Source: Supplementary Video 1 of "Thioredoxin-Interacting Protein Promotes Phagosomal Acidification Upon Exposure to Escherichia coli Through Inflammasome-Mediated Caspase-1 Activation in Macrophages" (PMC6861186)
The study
The authors ask what thioredoxin-interacting protein (TXNIP) does when macrophages take up and deal with bacteria. They compare peritoneal macrophages from wild-type (WT) mice and from Txnip knockout (KO) mice, collected after thioglycollate injection and exposed to Escherichia coli in culture.

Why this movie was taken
It is the live-imaging part of the phagocytosis assays, alongside flow cytometry, fixed-cell imaging and colony counts. Two panels are shown side by side: WT macrophages on the left, Txnip KO macrophages on the right, both infected with GFP-expressing E. coli. Green is GFP made by the bacteria; the macrophages carry no stated fluorescent label and appear in the grey transmitted-light image. There is no marker for phagosomes, pH or cell death. The file has 91 frames. The frame interval, total duration, bacterial dose for this movie and scale are not given.

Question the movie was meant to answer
How does the green bacterial signal behave over time in the WT and Txnip KO macrophage cultures, and do the two differ?

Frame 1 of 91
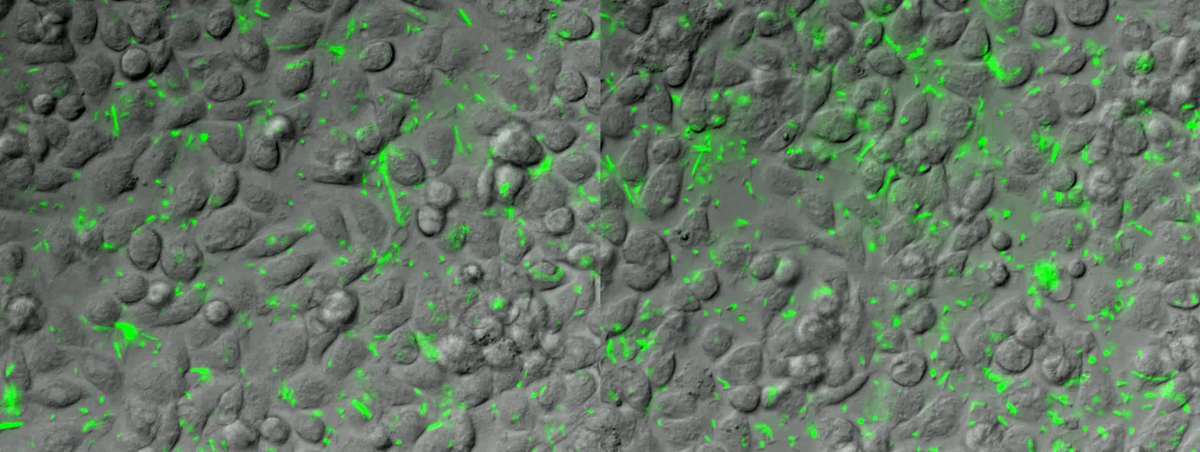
Thioglycollate-elicited peritoneal macrophages share the dish with live prey, E. coli that make their own GFP. Macrophages normally bind such bacteria through pattern-recognition, scavenger and opsonin receptors, wrap them in an actin-driven cup and seal them into a phagosome. That compartment then acidifies, fuses with lysosomes and attacks its contents with proteases, reactive oxygen and nitric oxide. TXNIP binds thioredoxin and restrains its reducing activity, and it also limits glucose uptake, so its loss could alter uptake, oxidative killing or both. GFP will report the balance: bacterial growth or arrival adds signal, while acid quenching, degradation or drifting away removes it, so fading alone would not prove killing.

At the start, both cultures are crowded with macrophages, some spread and elongated, others rounded or heaped in clusters. GFP is still bright in discrete short rods, a few long filaments or end-to-end chains, and clumps, so many bacteria remain structurally intact. Many lie in the gaps between cells; others overlap macrophages, where they could be inside, attached or simply above or below. The knockout field already seems to carry more bacteria, with some out-of-focus haze, so later differences must be judged against each culture's own starting load.

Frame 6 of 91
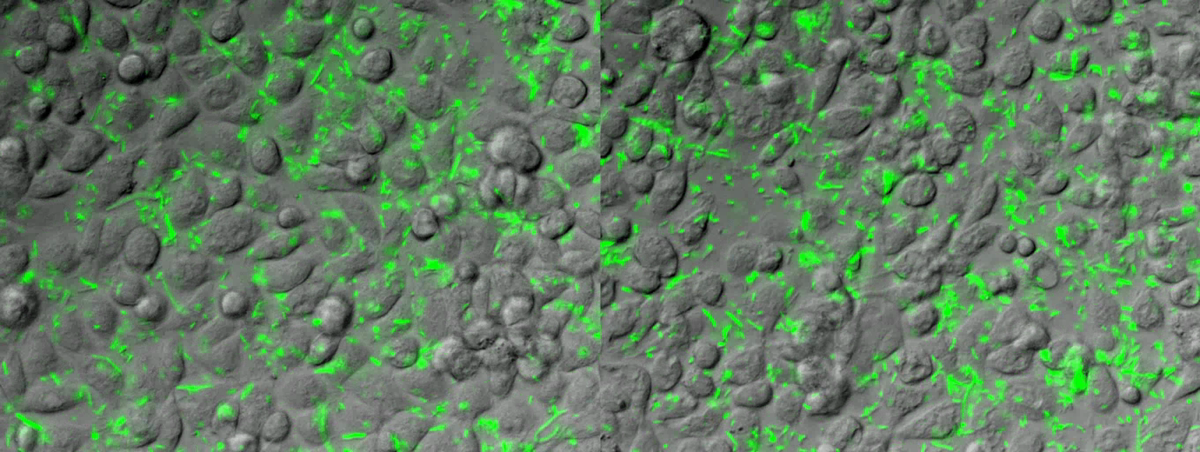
Bacterial supply is outpacing removal in both cultures, and faster in WT. By frame 6 GFP-bearing rods cover about 2.3 times their starting area in WT and 1.6 times in the knockout, so the knockout's initial lead has nearly closed (about 18% and 19% of each field). Because intact, bright rods multiply mainly in the spaces between macrophages, E. coli are probably dividing in the nutrient-rich medium, with settling from above adding to the count. Neither genotype shows net clearance yet, and the near-equal loads make later differences easier to read.

The macrophages largely hold their positions while bacteria rearrange around them. In the knockout, one clump leaves the side of a vacuolated cell within a frame, so it was not firmly held. Another stays beside a granular, rounded macrophage from frame 3 onward, and signal later extends over that cell. This suggests adhesion, possibly early engulfment, but a clump lying on top would look the same. The vacuolated cell's large clear compartment stays free of GFP, so it gives no evidence of live cargo.

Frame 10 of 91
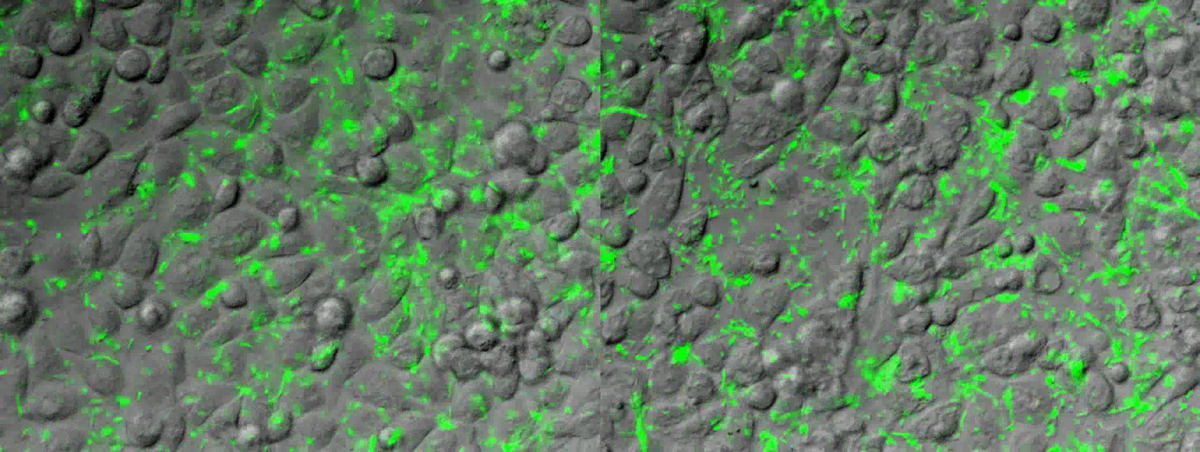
Most E. coli are still outside firm macrophage control: between successive frames, rods and loose clusters in the gaps largely change position, while most neighbouring macrophages stay put. Swimming, drift and settling could all cause this exchange, so the local pattern cannot be read as uptake or killing. Total GFP changes little beyond frame-to-frame variation in either culture, and the two are now matched, at roughly 16 to 20% of each field. Removal does not visibly exceed supply in either genotype, and the knockout no longer carries more bacteria.

The exception is the knockout clump beside the granular, rounded macrophage, which remains through every frame and shrinks from a broad patch over the cell to a compact mass at its edge. Lasting contact strengthens the case for adhesion. The macrophage may be gathering or partly engulfing the clump, but shedding of loosely attached outer bacteria would also compact it. Its core remains bright, with no sign of extensive GFP quenching or degradation.

Long rods or chains persist in both cultures. In other work, human macrophages engulfed elongated E. coli less well the longer they were (PMC11410268).

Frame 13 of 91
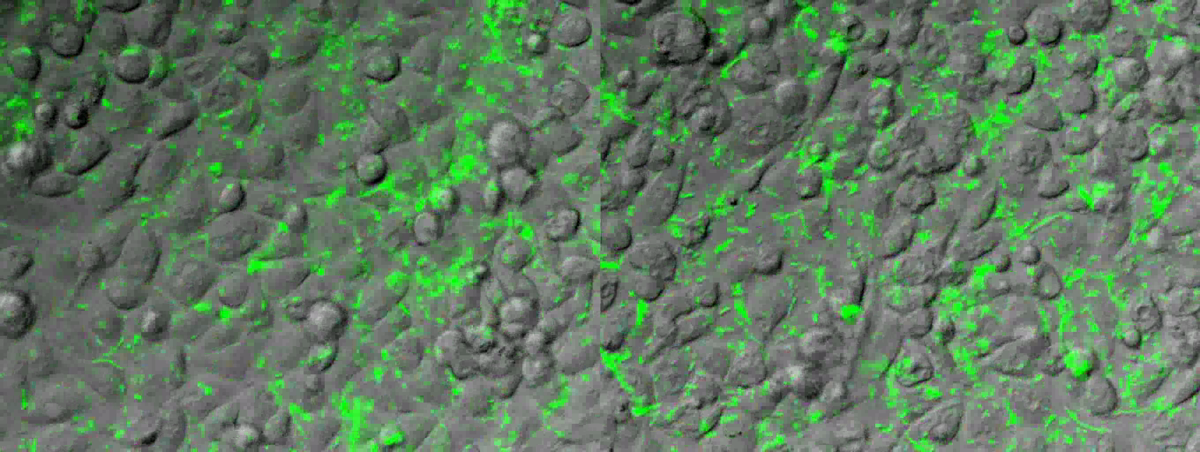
A few macrophages now appear to be holding bacteria while most E. coli remain mobile. In WT, a small rounded cell beside a larger rounded one keeps a GFP streak within its outline in every frame, although nearby bacteria rearrange and a loose cluster close by appears and largely disperses within a frame. Such retention fits internalised or firmly bound cargo, but without a phagosome marker bacteria stuck on top cannot be excluded. The streak stays visible, so complete quenching or digestion has not occurred.

In the knockout, a clump beside an elongated macrophage persists and enlarges, probably by capturing passing bacteria or by growth in place. The clump at the granular, rounded macrophage is broad and bright again, so its earlier compaction was not steady engulfment; bacteria probably join and leave it.

Free bacteria in WT look more clumped, but neither culture shows sustained GFP loss. These few contacts do not establish a genotype difference in uptake.

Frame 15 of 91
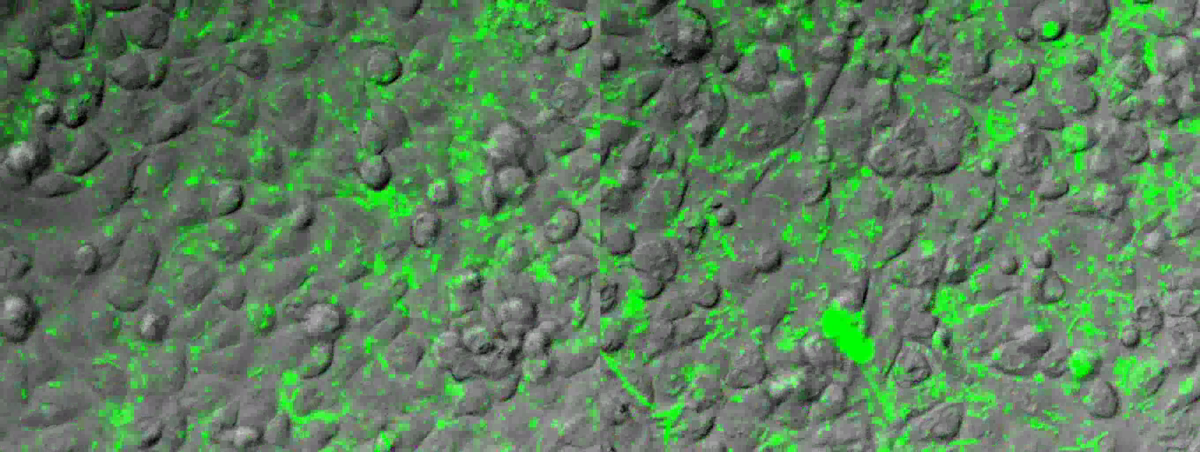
Both cultures gain bacteria abruptly at frame 15: after a slight dip at frame 14, GFP-covered area rises by about a third in WT and by half in the knockout. A synchronous step suggests bacteria settling, or a shared change of focus, on top of division.

The knockout also gains a large, dense E. coli aggregate beside the elongated macrophage that already held a small clump. The clump is little changed at frame 14, then a mass about the size of a macrophage lies against it one frame later. Division could hardly build that in one step, so a preformed aggregate probably drifted or settled there, perhaps caught by the attached bacteria. Engulfing such a bulky target would probably be slow, and its uniformly strong GFP gives no sign of digestion. It supplies less than a tenth of the knockout's rise, so most of the gain is elsewhere in the field.

The clump at the knockout's granular macrophage persists, supporting firm attachment. In WT, the streak in the small rounded cell is no longer evident, which weakens the case for stable internal cargo; detachment, a focus shift or GFP quenching could explain it. Bacteria also gather beside another rounded WT macrophage.

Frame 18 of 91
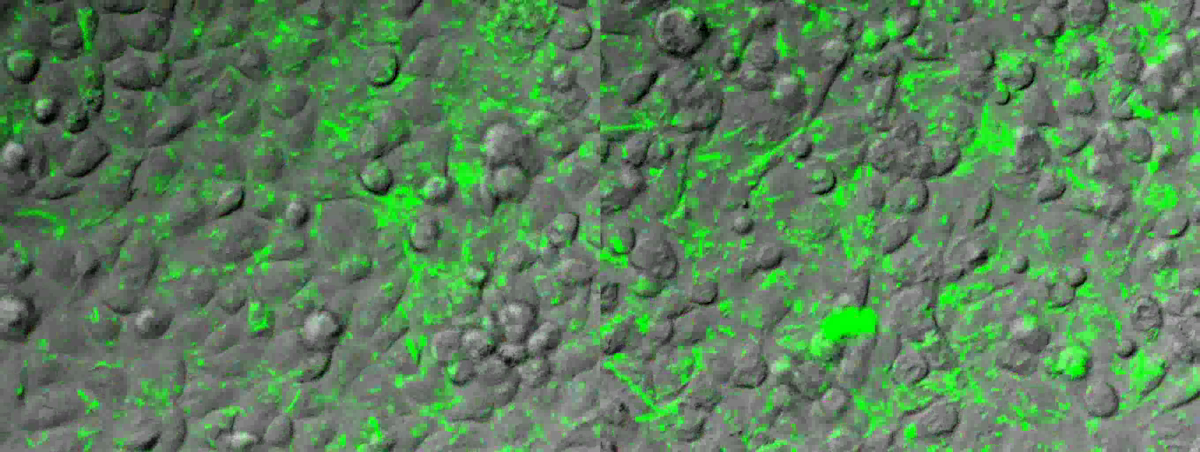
E. coli are outrunning removal in both cultures: by frame 18 GFP covers about a quarter of the WT field, over three times its starting area, and nearly a third of the knockout field. Division with continued settling fits this rise, and the knockout is only modestly ahead.

The knockout's large aggregate is held in place but not visibly taken apart. It swings from oblique to nearly horizontal by frame 16, then stays against the elongated macrophage, at most slightly smaller. Pivoting while staying in contact suggests a tether, perhaps macrophage receptors or sticky bacterial surfaces, although passive settling could look similar. By frame 18 bacterial signal also extends onto a neighbouring rounded macrophage, through newly arrived or shed bacteria; no engulfing cup can be resolved. The aggregate's GFP is saturated, so modest quenching or digestion inside it would go unseen.

Contact elsewhere is often brief: another knockout macrophage is covered by a bright patch at frame 17 and largely clear at frame 18, too quick a reversal to count as proven uptake and killing. In WT, bacteria keep gathering between two rounded macrophages, their arrangement changing while the cluster persists, so local retention occurs in both genotypes.

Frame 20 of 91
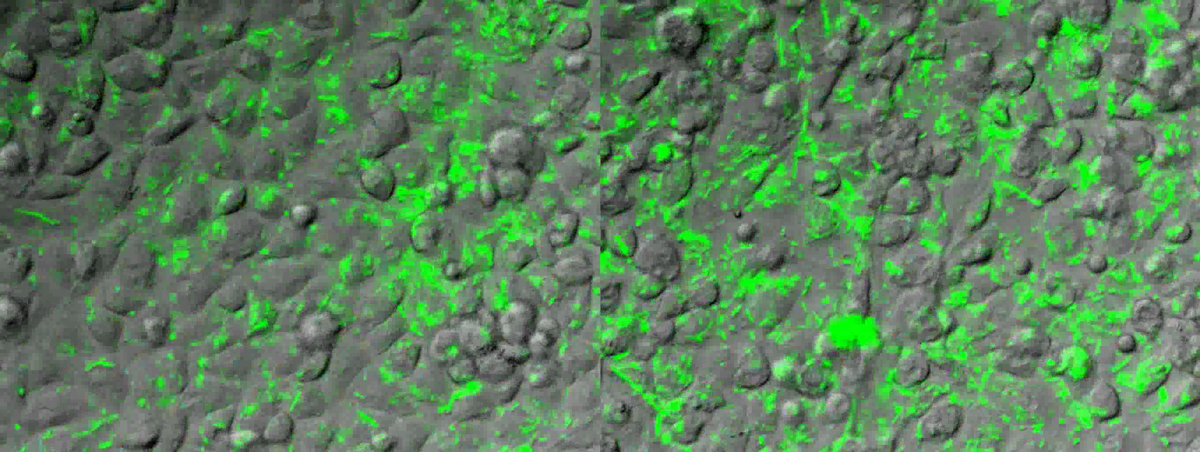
The cultures begin to part: the knockout goes on gaining bacteria through frame 20, while WT stops rising and slips slightly. Weaker removal or faster bacterial growth in the knockout could each start such a gap, and it opens from nearly equal loads.

Some macrophages in both cultures now hold bacteria across their whole surface or interior, while the free E. coli around them keep exchanging. In the knockout, a macrophage up and to one side of the large aggregate carries dim, speckled GFP that follows its outline in all three frames. In WT, a similar but brighter granular patch persists over one cell. Signal that stays cell-shaped while neighbouring rods move suggests many bound or engulfed bacteria. The dimmer speckles could reflect partial acid quenching or digestion, but also bacteria out of focus.

Other contacts are again brief. A WT rounded macrophage gains bright GFP at frame 19 and loses it by frame 20, and bacteria spread over a flat knockout macrophage are mainly along one edge a frame later. The signal beside the knockout aggregate also recedes from the neighbouring rounded cell, so that spread was not lasting capture. The aggregate itself stays anchored and saturated.

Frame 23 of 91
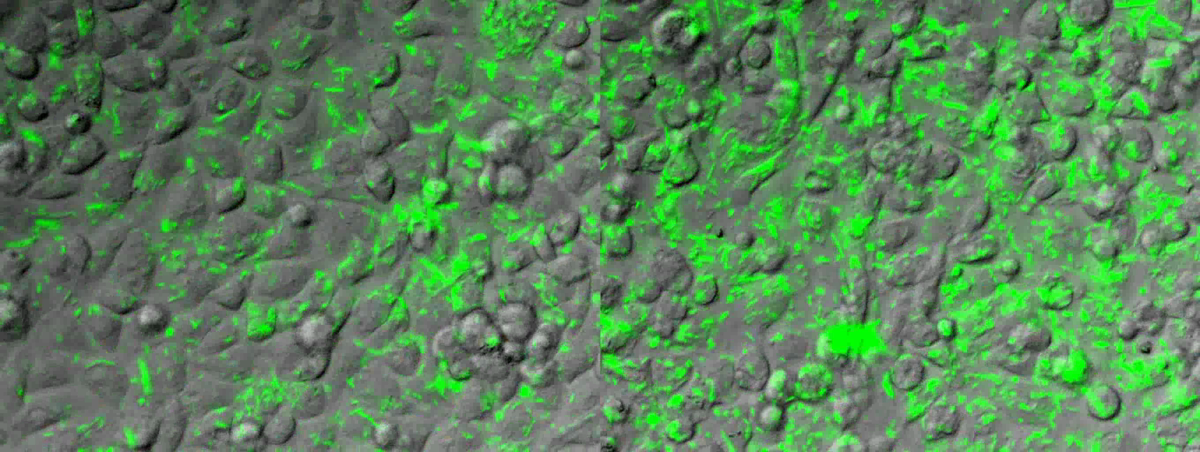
The knockout culture moves into clear bacterial gain: after a slight dip at frame 21 and little change at frame 22, GFP jumps at frame 23, in the gaps and over macrophages alike, to about 45% of the field. WT drops at frame 21 and recovers only to its frame 20 level, keeping its clusters near the rounded cells. Part of the last jump is shared by both cultures, so focus or settling may add to it. Even so, the knockout now has about twice the WT coverage, whereas the two were nearly equal around frame 10; its heavier first frame alone does not explain this. E. coli division, new arrivals or slower removal could each widen the gap.

Individual knockout macrophages also accumulate signal. One rounded cell goes from a faint haze to bright granules filling its outline by frame 23, and a cell beside the anchored aggregate brightens similarly. The previously speckled macrophage keeps its cargo without sustained dimming, which weakens the idea that its faint speckles marked progressive digestion. Engulfment or dense surface binding would fit. A large granular neighbour stays nearly free of GFP despite nearby bacteria, so macrophages differ in capture or quenching.

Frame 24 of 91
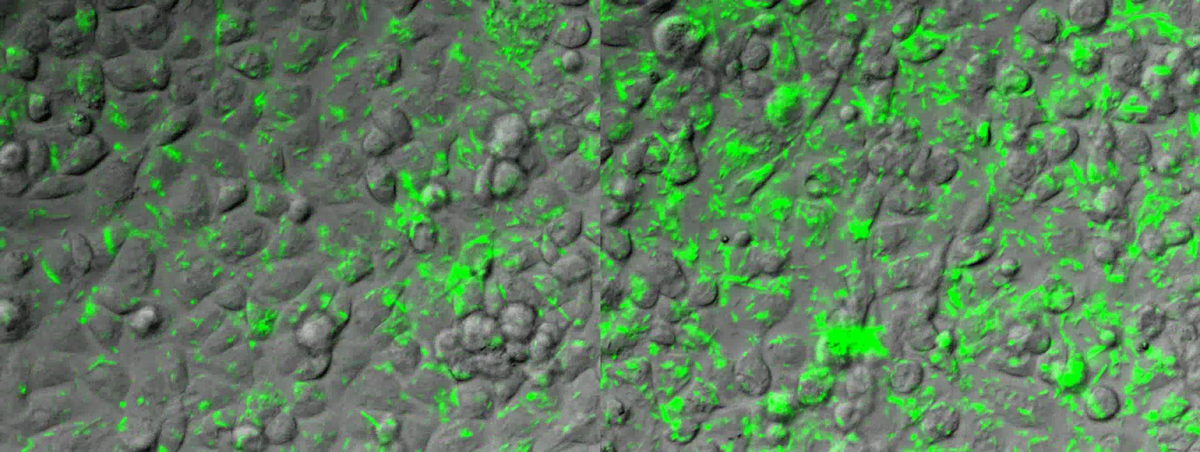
E. coli keep trading places around macrophages that hold onto only part of what touches them. In WT, the rods lying against the upper cell of a rounded pair are gone one frame later, so that contact was loose; swimming or drift explains such quick loss better than digestion. The small rounded macrophage beside the main WT cluster, by contrast, keeps bright GFP within its outline while the bacteria around it rearrange, and the lower cell of the pair retains a faint signal. Both fit bound or engulfed cargo, the fainter one perhaps partly quenched or simply out of focus.

In the knockout, bacteria now form a bright mass over a rounded macrophage near the upper edge, while the anchored aggregate and the granular cell beside it keep their signal. Coverage falls in both cultures in this single step, by about a fifth in the knockout and a quarter in WT. A synchronous drop points to focus or a shared shift in bacteria more than to killing. The knockout still carries about twice the WT signal.

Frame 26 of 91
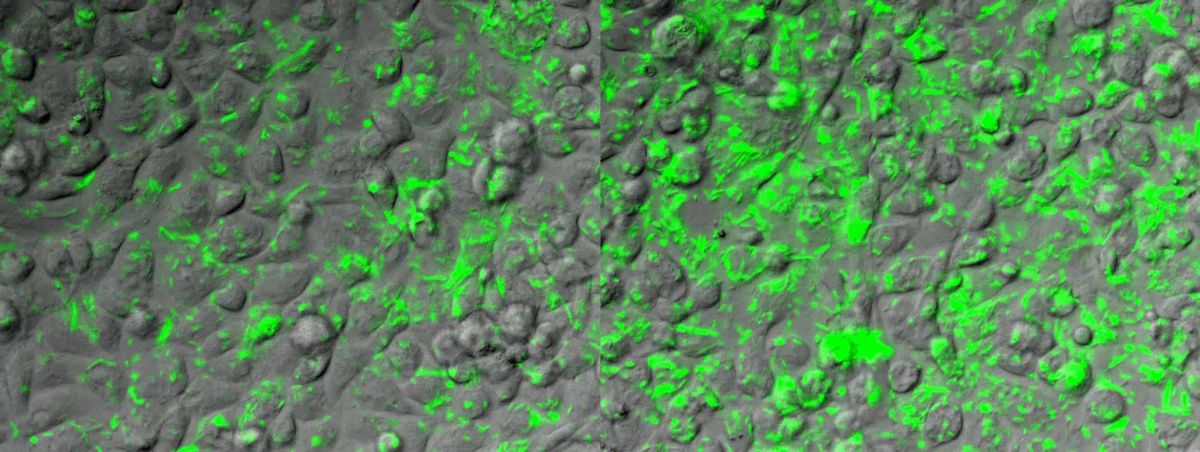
Bacterial signal climbs again in both cultures over frames 25 and 26, by about a third in the knockout and a fifth in WT, in the gaps and around macrophages. Growth outpacing removal is likely in the knockout, which now reaches nearly half its field, the highest coverage so far. Settling or focus probably contributes, since both cultures rise together and some of the new haze is out-of-focus bacteria. WT stays within its earlier range, so the gap is about two and a half fold.

Knockout macrophages are also gathering bacteria at their borders. By frame 26, rods trace much of the outline of one cell, which suggests surface binding rather than completed uptake. The clump at the end of an elongated macrophage persists and signal spreads along that cell. In contrast, the mass over the rounded macrophage near the upper edge shrinks to part of the cell but stays bright, so shedding or rearrangement explains this better than digestion.

In WT, the lower cell of the rounded pair brightens again, which weakens the idea that its faint signal marked progressive quenching.

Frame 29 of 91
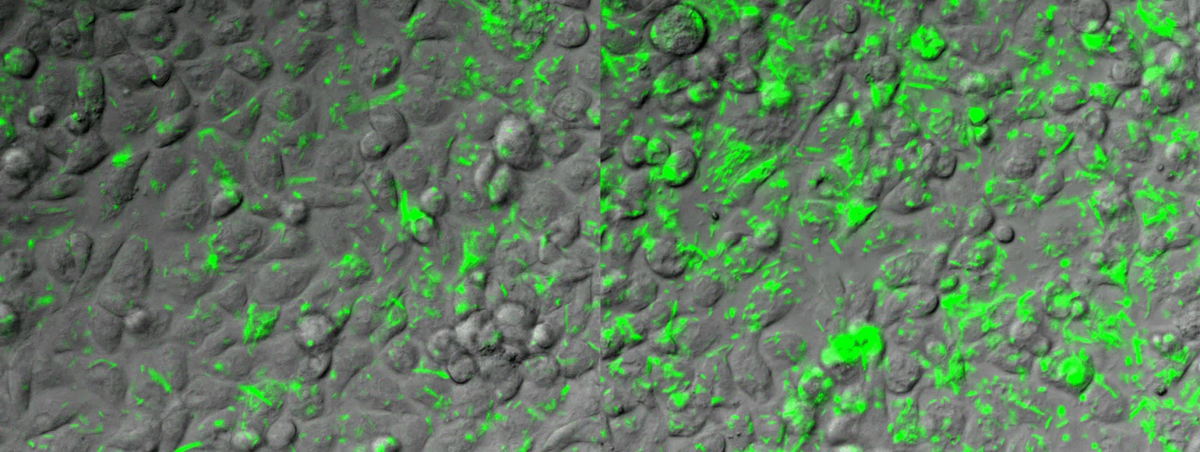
Both cultures lose bacterial signal together: from frame 26 to 29 GFP coverage falls by about 40% in WT and 30% in the knockout, and the gaps around the anchored aggregate and across the middle of the knockout field are visibly emptier. Much of the loss comes in one step at frame 29 in both, and out-of-focus haze fades too, so bacteria leaving the focal plane probably contribute, although uptake could also remove some. The WT loss is the larger in proportion, so the knockout now carries almost three times as much.

What stays behind shows which contacts are firm. In the knockout, two rounded macrophages keep bright GFP within their outlines in every frame, and rods remain roughly aligned along a flat, spread cell while free neighbours rearrange. Engulfment or strong surface binding fits, with no clear dimming to suggest digestion. The rods that traced one cell's border are largely gone by frame 27, so that binding was loose. The aggregate becomes more compact but stays saturated, probably by folding or shedding its edges. In WT, the main cluster beside the small rounded macrophage also persists.

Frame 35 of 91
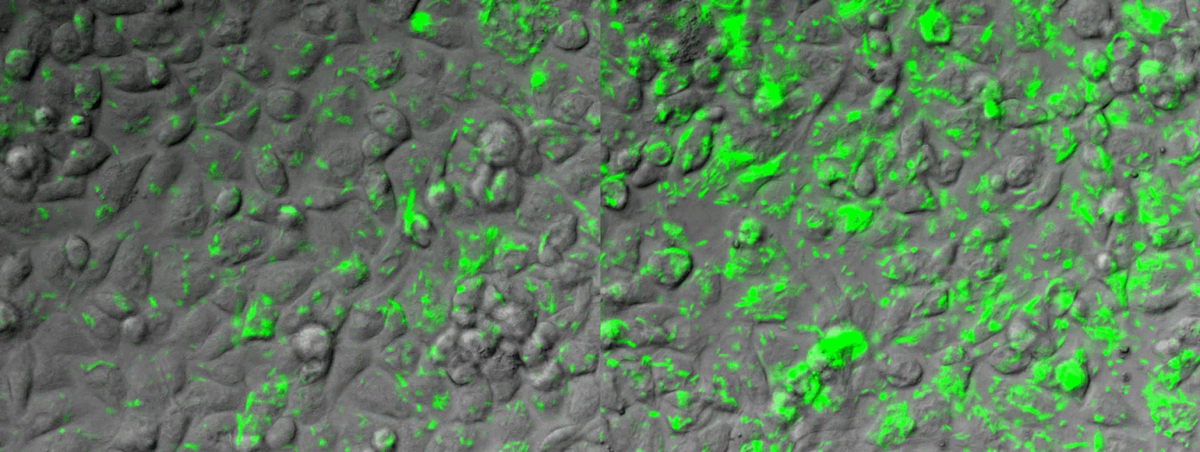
WT is now losing bacteria steadily while the knockout is not: after a brief partial recovery by frame 31, WT coverage falls to about 10% of the field by frame 35, well under half of what it was at frame 18, whereas the knockout fluctuates around 35%. In WT, long rods in the gaps become scarcer, leaving mostly small spots and persistent clusters at macrophages. Uptake could contribute, but drift or defocus would look similar.

In the knockout, a macrophage rounds up against a bright clump at frame 31 and keeps GFP along one side through frame 35. Such lasting contact suggests strong adhesion or engulfment in progress, though no cup can be resolved. A nearby rounded cell retains a smooth GFP mass throughout, probably packed bacteria, with no clear dimming to indicate digestion. The anchored aggregate changes shape but stays saturated.

A large, swollen and granular knockout macrophage loses its smooth, spherical outline from frame 31 and is reduced to a darker granular area over the next few frames, with bacteria gathering beside it by frame 35. It may have collapsed or spread; without a death marker, lysis is only a guess.

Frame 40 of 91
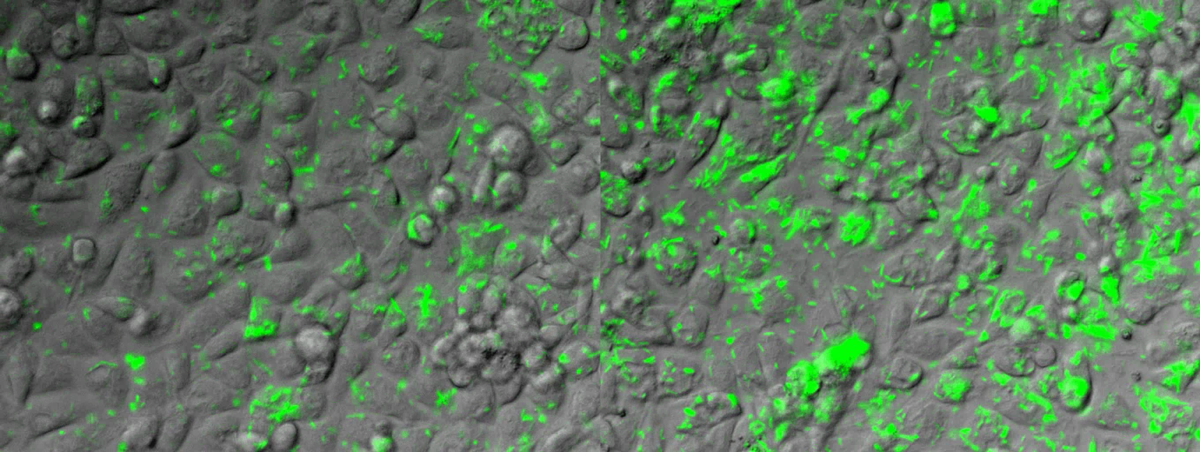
A WT macrophage both holds and loses bacteria. The small rounded cell beside the rounded pair starts with elongated bacteria or a chain lying against it and projecting past its edge, and already carries a bright GFP crescent within its outline. The projecting part swings outward by frame 38 and is gone at frame 39, when a rod of similar length lies in the gap below, so it probably detached rather than being drawn in. The crescent stays equally bright through frame 40. It is firmly retained cargo, internal or surface-bound, with no sign of digestion.

In the knockout, bacteria gather densely beside a pale rounded macrophage at frame 39, then partly disperse, so this is mostly local exchange. Nearby, another rounded cell keeps a compact GFP mass in every frame, consistent with firm binding or engulfment. The anchored aggregate stays saturated.

Coverage eases slightly in both cultures. The knockout carries more than three times the WT signal, although the two were nearly equal early on, around frames 6 to 14. Removal has therefore probably lagged bacterial supply more in the knockout, though GFP cannot say which side changed.

